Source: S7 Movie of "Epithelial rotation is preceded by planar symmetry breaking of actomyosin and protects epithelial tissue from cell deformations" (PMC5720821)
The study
The authors film living, cultured Drosophila egg chambers by fast confocal microscopy. The follicle epithelium surrounding the germline cells normally rotates about the anterior-posterior axis, along the surrounding basement membrane. They ask how non-muscle Myosin II behaves at the basal surface of these cells and what Fat2 does in it.

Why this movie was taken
It compares mutant and control cells side by side in one tissue. It shows the basal surface of a stage 7/8 mosaic egg chamber with a small fat2[58D] mutant clone made by FRT-Flp recombination. White is MRLC::GFP, the tagged regulatory light chain of Myosin II. Red is a nuclear marker (ubi-mCherry): cells with red nuclei are controls, cells without are fat2 mutant. Single panel; anterior is left. One frame every 7 s; the printed clock (min:s) runs from 00:00 to 05:43. Scale bar 5 µm.

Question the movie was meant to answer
How do the Myosin II signal and the cells themselves behave over time in fat2 mutant cells and in their control neighbours?

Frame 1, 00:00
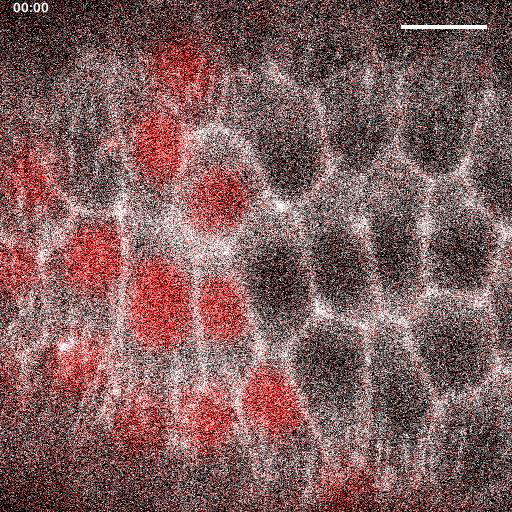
The follicle epithelium is a single cell layer wrapped around the germline, with its basal side against a basement membrane. In a normal egg chamber its cells crawl together along that matrix, around the anterior-posterior axis. Parallel basal actin bundles lie across the axis, along the direction of travel, with protrusions at the leading edges. Earlier work showed that Fat2, a planar-polarised atypical cadherin, is needed for this rotation and for tissue-wide bundle alignment. Non-muscle Myosin II can pull on actin at the cell cortex and in basal bundles, and MRLC::GFP reports where it is and how it changes. The mosaic asks whether a small group of cells without Fat2 handles myosin or moves differently when its neighbours are normal.

Here control cells with mCherry-positive nuclei lie mainly anteriorly and border a mutant group whose nuclei are mCherry-negative, seen as dark ovals excluding MRLC::GFP. One streaked cell on the anterior side shows no nuclear mCherry although its neighbours do, so its genotype is uncertain. Myosin outlines cells of both genotypes, with brighter patches at some junctions and vertices. Fine streaks across the axis, probably basal bundles, appear mostly toward the margins, where the curved tissue is likely cut more basally; the central plane passes through nuclei. Genotype differences in basal myosin therefore cannot be judged yet, and one frame cannot show migration or pulsing.

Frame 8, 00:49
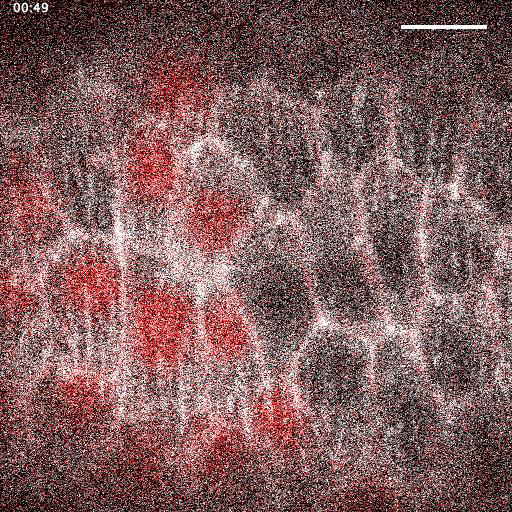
Both genotypes are moving in the same direction, across the anterior-posterior axis, as expected if the epithelium is rotating around the egg chamber. Control nuclei advance about 1.0-1.4 µm in 49 s, and cells and vertices of the fat2 mutant group about 0-0.8 µm, with contacts kept. The edge of the tissue in focus shifts the same way by about 1 µm, so part of this is probably drift or roll of the whole sample, and the speed difference may come from tilt. Other work shows that migrating neighbours can carry small fat2 groups along (PMC9576270).

Myosin also shows more clearly as fine parallel streaks across the axis, probably marking basal actin bundles. They are most prominent in control cells, but a posterior mutant cell that first appeared smooth now carries them in a similar orientation, so bundles can align in this small clone. Control nuclei fade slightly and mutant nuclei look less dark as streaks appear, suggesting that the optical plane has shifted basally, so this need not be new myosin recruitment. Junctional patches persist or flicker, without a convincing pulse in either genotype.

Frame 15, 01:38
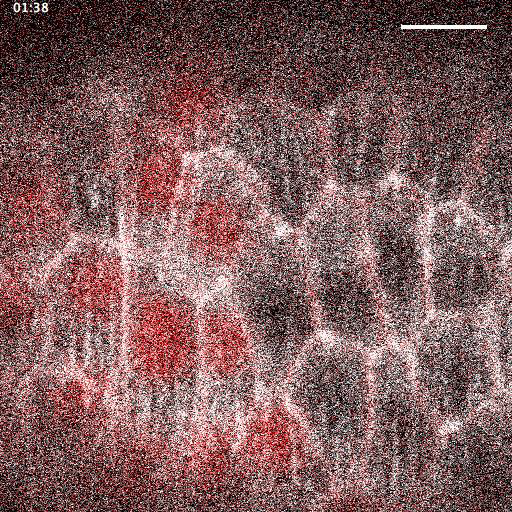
The sheet keeps moving across the anterior-posterior axis as one unit, and the fat2 mutant cells keep pace. Over these 49 s, mutant cells and vertices advance by about 0.7-1.1 µm and control junctions and nuclei by about 0.1-1.0 µm, so neither genotype is consistently faster. Neighbours stay the same across the clone border, so adhesion to moving controls is probably enough to carry mutant cells along, though they may also crawl themselves. The edge of the tissue in focus again shifts the same way, by about 1 µm, so sample drift or roll could account for much of the advance.

Myosin remains at the cortex of both genotypes. In one posterior mutant cell the basal streaks are clearest near 01:10, then weaken as the outline sharpens on its side and rear. This could be cortical recruitment but also fits a small focus shift. Control cells retain parallel streaks, and some mutant cells show them in the same orientation. Bright vertex patches travel with their junctions and flicker, without a resolved pulse or accompanying cell contraction.

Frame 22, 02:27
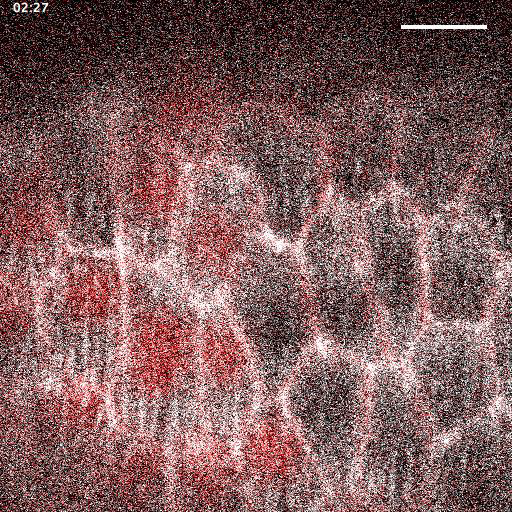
The epithelium keeps moving as one sheet across the anterior-posterior axis, and the fat2 mutant cells stay in step. Over these 49 s, mutant cells and vertices advance about 0.3-0.8 µm and control nuclei about 0.4-1.0 µm, in the same direction and with the same neighbours. This fits mechanical coupling through junctions, but the edge of the tissue in focus moves along with the cells by about 0.8 µm, so drift or roll of the sample still contributes.

Myosin changes mostly at the cell edges. Inside the clone, a vertex patch grows into a short bar along a junction between two mutant cells, at the rear of the cell ahead, with one end touching a control cell. Myosin also builds up at the rear of a narrow mutant cell farther inside the clone. Among the controls, a broad patch narrows into an oblique band between neighbours. All three could mean myosin building up along junctions, but a small change of optical plane could resolve them the same way. Control cells still carry parallel basal streaks, and a few mutant cells at the margins share their orientation. Neither genotype shows a clear myosin pulse coupled to contraction.

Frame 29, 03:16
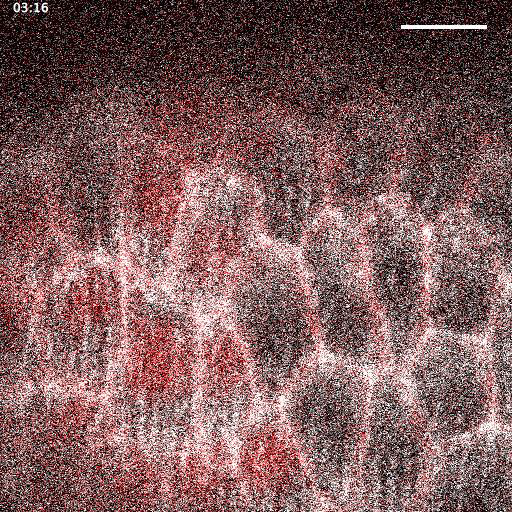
The epithelium continues to move as a coupled sheet across the anterior-posterior axis, with no neighbour exchange at the clone border. Mutant cells and vertices advance about 0.3-0.9 µm in 49 s, and control nuclei and vertices about 0.3-0.6 µm, so cells lacking Fat2 still keep up. The edge of the tissue in focus has also shifted with them, by about 3.7 µm since 00:00, about as far as the cells. The movement so far therefore cannot be separated from drift or roll of the sample.

Cortical myosin rearranges over tens of seconds. The short bar between the two mutant cells is brightest near 02:34, then returns to its earlier level by 03:16, so that enrichment was temporary. At the rear of the narrow mutant cell, myosin sharpens into an arc by about 02:48-03:02, then looks less crisp on its posterior flank but stays bright. Local actomyosin turnover is plausible, but focus could contribute, and the cell does not clearly contract.

Control cells keep parallel basal streaks, somewhat weaker in several cells. All control nuclei are dimming gradually, so bleaching probably contributes; streaks crossing one nucleus still suggest a slightly more basal plane there. The mutant centre is still cut through nuclei, so basal myosin cannot be compared fairly.

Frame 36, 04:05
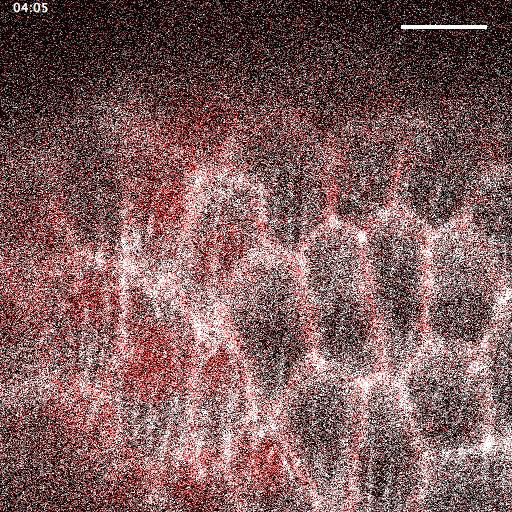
The follicle cells are still moving as one coupled sheet across the anterior-posterior axis, more slowly than before. The fat2 mutant cells and vertices advance about 0.2-0.6 µm in 49 s and control nuclei and vertices about 0-0.4 µm, with no neighbour exchange at the border. The edge of the tissue in focus no longer follows them and slips back slightly, so the drift seen so far does not explain this advance, and it is probably residual rotation. Whether mutant cells crawl or are carried remains open.

In the mutant group, myosin becomes more compact at the rear of the narrow cell whose rear arc had sharpened, where a vertex patch strengthens by about 03:44 and persists. On a nearby transverse mutant junction, the patch at the posterior end brightens by about 03:44 and stays bright. Local cortical remodelling is plausible, but neither cell clearly contracts.

Basal streaks fade in some control and marginal mutant cells by 04:05, while other controls keep or strengthen theirs. Mutant junctions at the margin sharpen as their streaks fade, which suggests local shifts of the optical plane rather than myosin loss.

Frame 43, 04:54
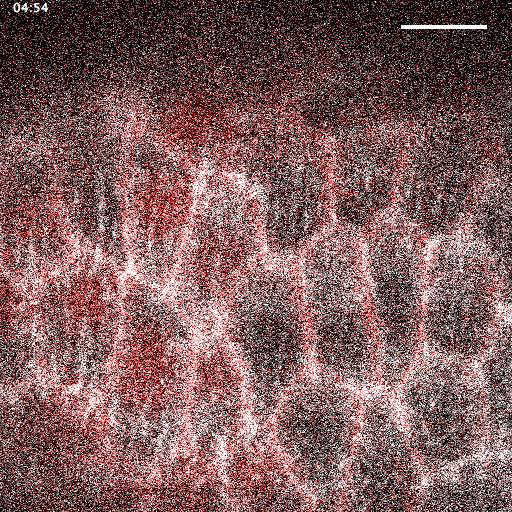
The follicle sheet keeps moving across the anterior-posterior axis without cells at the clone border exchanging neighbours. Most fat2 mutant cells and vertices advance about 0.2-0.8 µm in 49 s, while most control vertices and nuclei move little, roughly 0-0.4 µm. The edge of the tissue in focus does not advance with them. Mutant cells are therefore still not lagging. The uneven displacement could be local deformation, but tilt of the curved tissue could also cause it, so it is not evidence of faster mutant crawling.

At the rear of the narrow mutant cell, myosin persists along the transverse junction and onto its posterior flank, so this enrichment lasts for more than a minute. A bright patch at a more posterior mutant junction instead broadens and then dims by 04:54. Local cortical turnover is plausible, though neither change brings clear contraction.

Basal streaks strengthen through the interval in some control cells, and in the anterior streaked cell of uncertain genotype they return after about 04:40. One marginal mutant cell also gains faint streaks in the shared orientation, while another has lost most of its own. The reappearance is patchy, so focus on the curved surface probably explains it better than bundle assembly.

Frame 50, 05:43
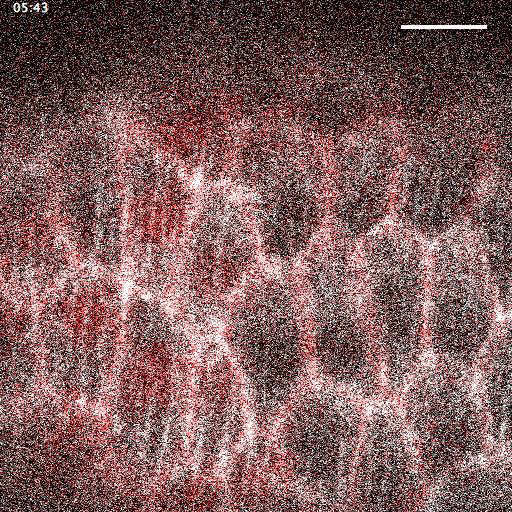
The epithelium is still moving as one sheet across the anterior-posterior axis. Most control nuclei advance about 0.5-1 µm in 49 s, though some control points move less, and fat2 mutant cells and vertices advance about 0-0.6 µm, reversing the previous interval's bias. The brief speed differences therefore do not follow genotype. Neighbours are retained throughout, and the edge of the tissue in focus stays roughly still while cells advance. A small mutant group thus keeps up while embedded in moving controls, probably through junctional coupling, though its own traction remains possible.

Myosin at the rear of the narrow mutant cell loses its compact patch and spreads into a more even band, but remains brighter than most mutant junctions at 05:43, so the enrichment redistributes rather than ends. At the clone border, a diffuse control patch resolves into an oblique junctional band. Turnover or focus could explain both.

Control streaks persist and now cross some nuclear signal, as several mutant vertices blur, suggesting a slightly more basal plane. Neither genotype shows a clear contractile pulse, and six outlined mutant cells have kept a nearly constant area. The nuclear-level cut through the mutant centre still leaves basal pulsing there unresolved.

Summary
The follicle epithelium moves as a junctionally connected sheet over its basement membrane. In other studies, Fat2-dependent protrusions and aligned basal actin bundles support this rotation. Here, control and fat2 mutant cells move together across the anterior-posterior axis. Control nuclei and the outlined mutant cells both advance about 3.3-4.4 µm by 05:43, and I saw no neighbour exchange at the clone border. Brief speed differences (00:49, 04:54) reverse or disappear, so they do not follow genotype. Until 03:16 the edge of the tissue in focus shifts with the cells by about 3.7 µm, so much of that advance could be drift or roll of the sample. Afterwards the edge slips back slightly while cells still advance, mostly by 0.8-1.6 µm, which is better evidence for rotation. Moving neighbours probably carry the mutant cells, as reported for small fat2 groups (PMC9576270), but their own traction remains possible.

MRLC::GFP stays at the cortex of both genotypes, with patches and bands that change over tens of seconds to minutes. Parallel streaks, probably myosin on basal actin bundles, are clearest in controls from 00:49 and also occur in some mutant cells, mostly marginal. They come and go with the depth of the cut, so focus explains part of it.

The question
Partly. The movie shows that a small fat2 mutant group keeps pace with its control neighbours: compare 00:00, 01:38, 03:16 and 05:43. It does not show whether mutant cells crawl or are carried. Myosin is cortical in both genotypes, and oriented streaks are most consistent in controls, but also appear in some mutant cells (00:49, 01:38). I saw no convincing contractile pulse in either genotype, and six outlined mutant cells held their area with only about 4-7% variation. Strong basal myosin oscillations are described at stages 9-10, after rotation ends (PMC7961075), so their absence here is not surprising. It cannot rule pulses out, because the signal is noisy, the plane shifts, and the central mutant cells are cut through their nuclei. A genotype difference in basal myosin is therefore unresolved.

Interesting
1. Some mutant cells near the clone margins carry streaks oriented like those of controls. Neighbours or shared matrix might align bundles without Fat2 inside the cell. Confidence is moderate for the streaks, low for the cause. Test: basal actin and MRLC stacks across clones of different sizes, scored by distance from the border.

2. Myosin at the rear of a narrow mutant cell builds up from about 01:38-02:27, is strongest near 04:33, and is still raised, though more spread, at 05:43. In this study's rotating stage 7 control, large MRLC::GFP dots also sit at the lagging end. Movement with neighbours might restore some rear bias without Fat2, or the junction may be resisting stretch. Confidence is low to moderate, from one cell with possible focus effects. Test: full-depth imaging with a membrane marker, scoring front-to-rear myosin in many mutant cells, then laser cuts at rear and side junctions in both genotypes.

3. Cells advance less after about 03:16, at about half the earlier rate in controls and two thirds in mutants. The edge of the tissue in focus stops moving with them at the same time, so the slowing probably reflects the end of a sample drift or roll rather than weaker migration. Confidence is moderate; tilt of the curved tissue could mimic it. Test: volumetric movies that track the basement membrane as a reference.

